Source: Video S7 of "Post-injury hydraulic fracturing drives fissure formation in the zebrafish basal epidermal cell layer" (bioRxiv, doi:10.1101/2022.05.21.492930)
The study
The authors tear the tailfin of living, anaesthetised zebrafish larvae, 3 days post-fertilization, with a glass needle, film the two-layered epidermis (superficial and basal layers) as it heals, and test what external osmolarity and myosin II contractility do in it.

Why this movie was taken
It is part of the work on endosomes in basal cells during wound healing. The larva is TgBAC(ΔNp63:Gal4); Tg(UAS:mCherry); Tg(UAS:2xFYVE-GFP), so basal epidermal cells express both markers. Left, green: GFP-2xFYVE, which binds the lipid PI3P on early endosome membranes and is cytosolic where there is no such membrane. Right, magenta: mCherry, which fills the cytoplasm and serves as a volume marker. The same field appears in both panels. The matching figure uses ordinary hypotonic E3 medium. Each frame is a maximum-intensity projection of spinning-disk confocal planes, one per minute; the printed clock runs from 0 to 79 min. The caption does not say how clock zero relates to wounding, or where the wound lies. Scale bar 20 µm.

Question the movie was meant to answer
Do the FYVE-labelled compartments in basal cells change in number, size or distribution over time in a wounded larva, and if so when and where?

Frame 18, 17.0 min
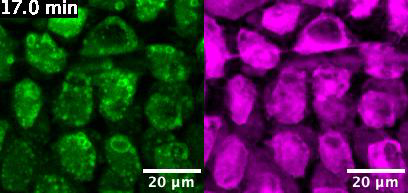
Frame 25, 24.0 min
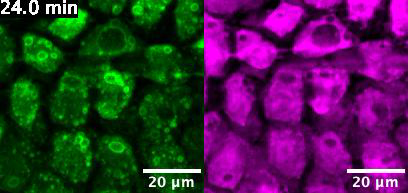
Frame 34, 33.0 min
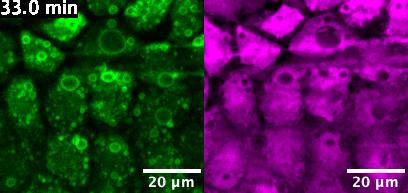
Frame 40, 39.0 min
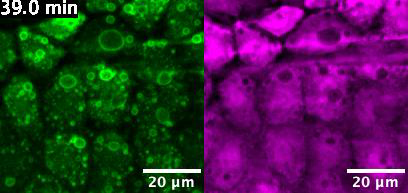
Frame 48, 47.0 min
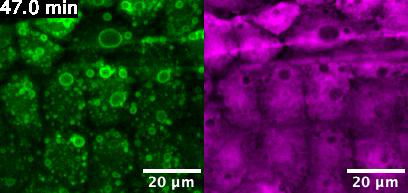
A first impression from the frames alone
Shrinkage seems confined to the PI3P-coated phase and stops before the coat is lost. Seen, using sizes in the notes: the low vacuole shrinks from about 5.4 to 2.5 µm while coated, then loses its rim by 47 min with its hole nearly unchanged. The giant vacuole shrinks from about 9.6 to 6 µm while coated, nearly stops by 57-67 min, and only then loses its coat. The right central vacuole keeps its coat and keeps shrinking to the end. Inference: PI3P-dependent tubulation or ion export may power shrinkage, and its end may mark conversion to a later compartment. Shrinkage could also simply reach a limit set by trapped solute, with coat loss unrelated. The giant hole measuring nearer 5 µm at 77 min weakens a strict plateau.

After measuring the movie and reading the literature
Four of seven vacuoles slow before PI3P fades
In skin cells near a wound in one fish larva, four of seven tracked fluid-filled vacuoles shrink and nearly stop before their PI3P-labelled rim fades, but total label may already be falling, and what drives the shrinkage was not tested.

What cannot be tested comes first. Whether PI3P powers shrinkage needs Vps34 or PIKfyve inhibition; conversion needs a late marker; true volume needs z data. None exists, and no other movie opened carries the label. Cause stays open.

What is seen: basal epidermal cells near a torn fin fill with large vacuoles. I tracked seven in one larva, fitting the green rim and the magenta hole. Four (giant, low, left, right-hand) shrink by about a third to a half in diameter, nearly stop, and lose rim contrast 4-15 printed minutes later. At the slowdown the rim was at 88-99% of its peak. Synthetic rings show the fit is reliable except for the smallest, faintest ones. A brightening neighbour excludes global bleaching, and persisting holes in at least three argue against focus loss.

What goes against it: three of seven do not fit. The far-right vacuole still shrinks as its rim fades. The right central vacuole keeps a bright rim while nearly static. The lower-left ring stays coated for about 50 minutes at almost constant size, then dims. Rim contrast is also only label density: a crude total-label proxy, contrast times diameter squared, drops below 80% of peak before the slowdown in all four. The traces beat a single exponential only modestly, so a distinct stop is not proved. Some magenta traces still fall after the rim has slowed (left at 50-61, giant at 60-79), and the right central hole may shrink before its rim appears.

Two cautions on the movie. The panels slide against each other by about 10 pixels. Fig 6A's '10' and '30 mpw' match printed clock about 20 and 60 by eye, so rates may be off twofold; order survives.

The best reading, inferred, is ordinary macropinosome resolution: water leaves with exportable solute, size approaches a residual value, and PI3P is removed later. Ion-driven shrinkage before sorting is known in macrophages (PMC9203271); PI(3,5)P2, made from PI3P, activates the sodium channel (PMC9630563); enlarge-then-shrink is seen in Dictyostelium (PMC10309190). New is only the in vivo order of slowing and rim fading in four of seven vacuoles. Four breaks near 45-47 could also reflect one tissue event.

The source paper counts vesicles by size class to 30 mpw; in the passages, Fig 6 and Fig S4 I found no single-vacuole shrinkage or coat loss. This is a modest in vivo case of known biology, worth testing in the authors' eight fish.

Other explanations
(1) PI3P-dependent tubulation or ion export powers shrinkage and its decline ends it (about 13%). For: clear shrinkage is mostly in the coated phase; the total-label proxy falls during shrinkage; literature puts PI(3,5)P2 upstream of TPC. Against: density is near peak at the break; two coated rings are nearly static.
(2) Reaching residual size triggers conversion (about 5%). For: 4 of 7. Against: far-right fades while shrinking; lower-left dims with no shrink phase; right central is static but not fading; residual sizes span 2.75-6 µm.
(3) Geometry as cells re-flatten (about 5%). For: no z; the giant turns oval. Against: both axes fall in the four, and both channels show decline.
(4) Bleaching, focus or fit bias (<3%): against, brightening neighbour, persisting holes, synthetic rings.
(5) Tissue-wide timing: breaks at 45, 45, 47 and 45 (giant, right-hand, left, far-right) are close and may reflect one tissue event; low at 30 and right central at 52 differ. A contributor I cannot exclude.

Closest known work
Nearest: PMC9203271 (opened, passages): macrophage macropinosomes shrink through Na+ and Cl- exit with water, upstream of sorting. Same: large vacuoles shrink before later trafficking. Differs: cultured macrophages; no shrinkage-versus-PI3P-loss alignment in the passages read. Left as new: the order of slowing and rim fading in 4 of 7 vacuoles in wounded epidermis in vivo.
PMC9630563 (opened, passages): review; PI(3,5)P2 made from PI3P by PIKfyve activates TPCs (citing Freeman 2020, not opened).
PMC10309190 (opened, passages): Dictyostelium macropinosomes enlarge briefly then shrink; on phagosomes 2xFYVE comes first and partly drops as the PI(3,5)P2 reporter appears.
PMC2726762, PMC8980073 (abstract openings only): Rab5-to-Rab7 progression on macropinosomes. PMC7721437 (title and opening only): same lab and tissue, different question.

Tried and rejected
Bleaching, focus and fading-rim bias. Rigid pairing of panels: offset drifts. Magenta diameters as main measure: noisier; kept as a check and contrary values reported. Magenta far-right track: unusable. A check breaks and exponentials: included failed frames, replaced by a check. Rim contrast as total PI3P: rejected. Bottom-left ring at the frame edge viewed, not measured.

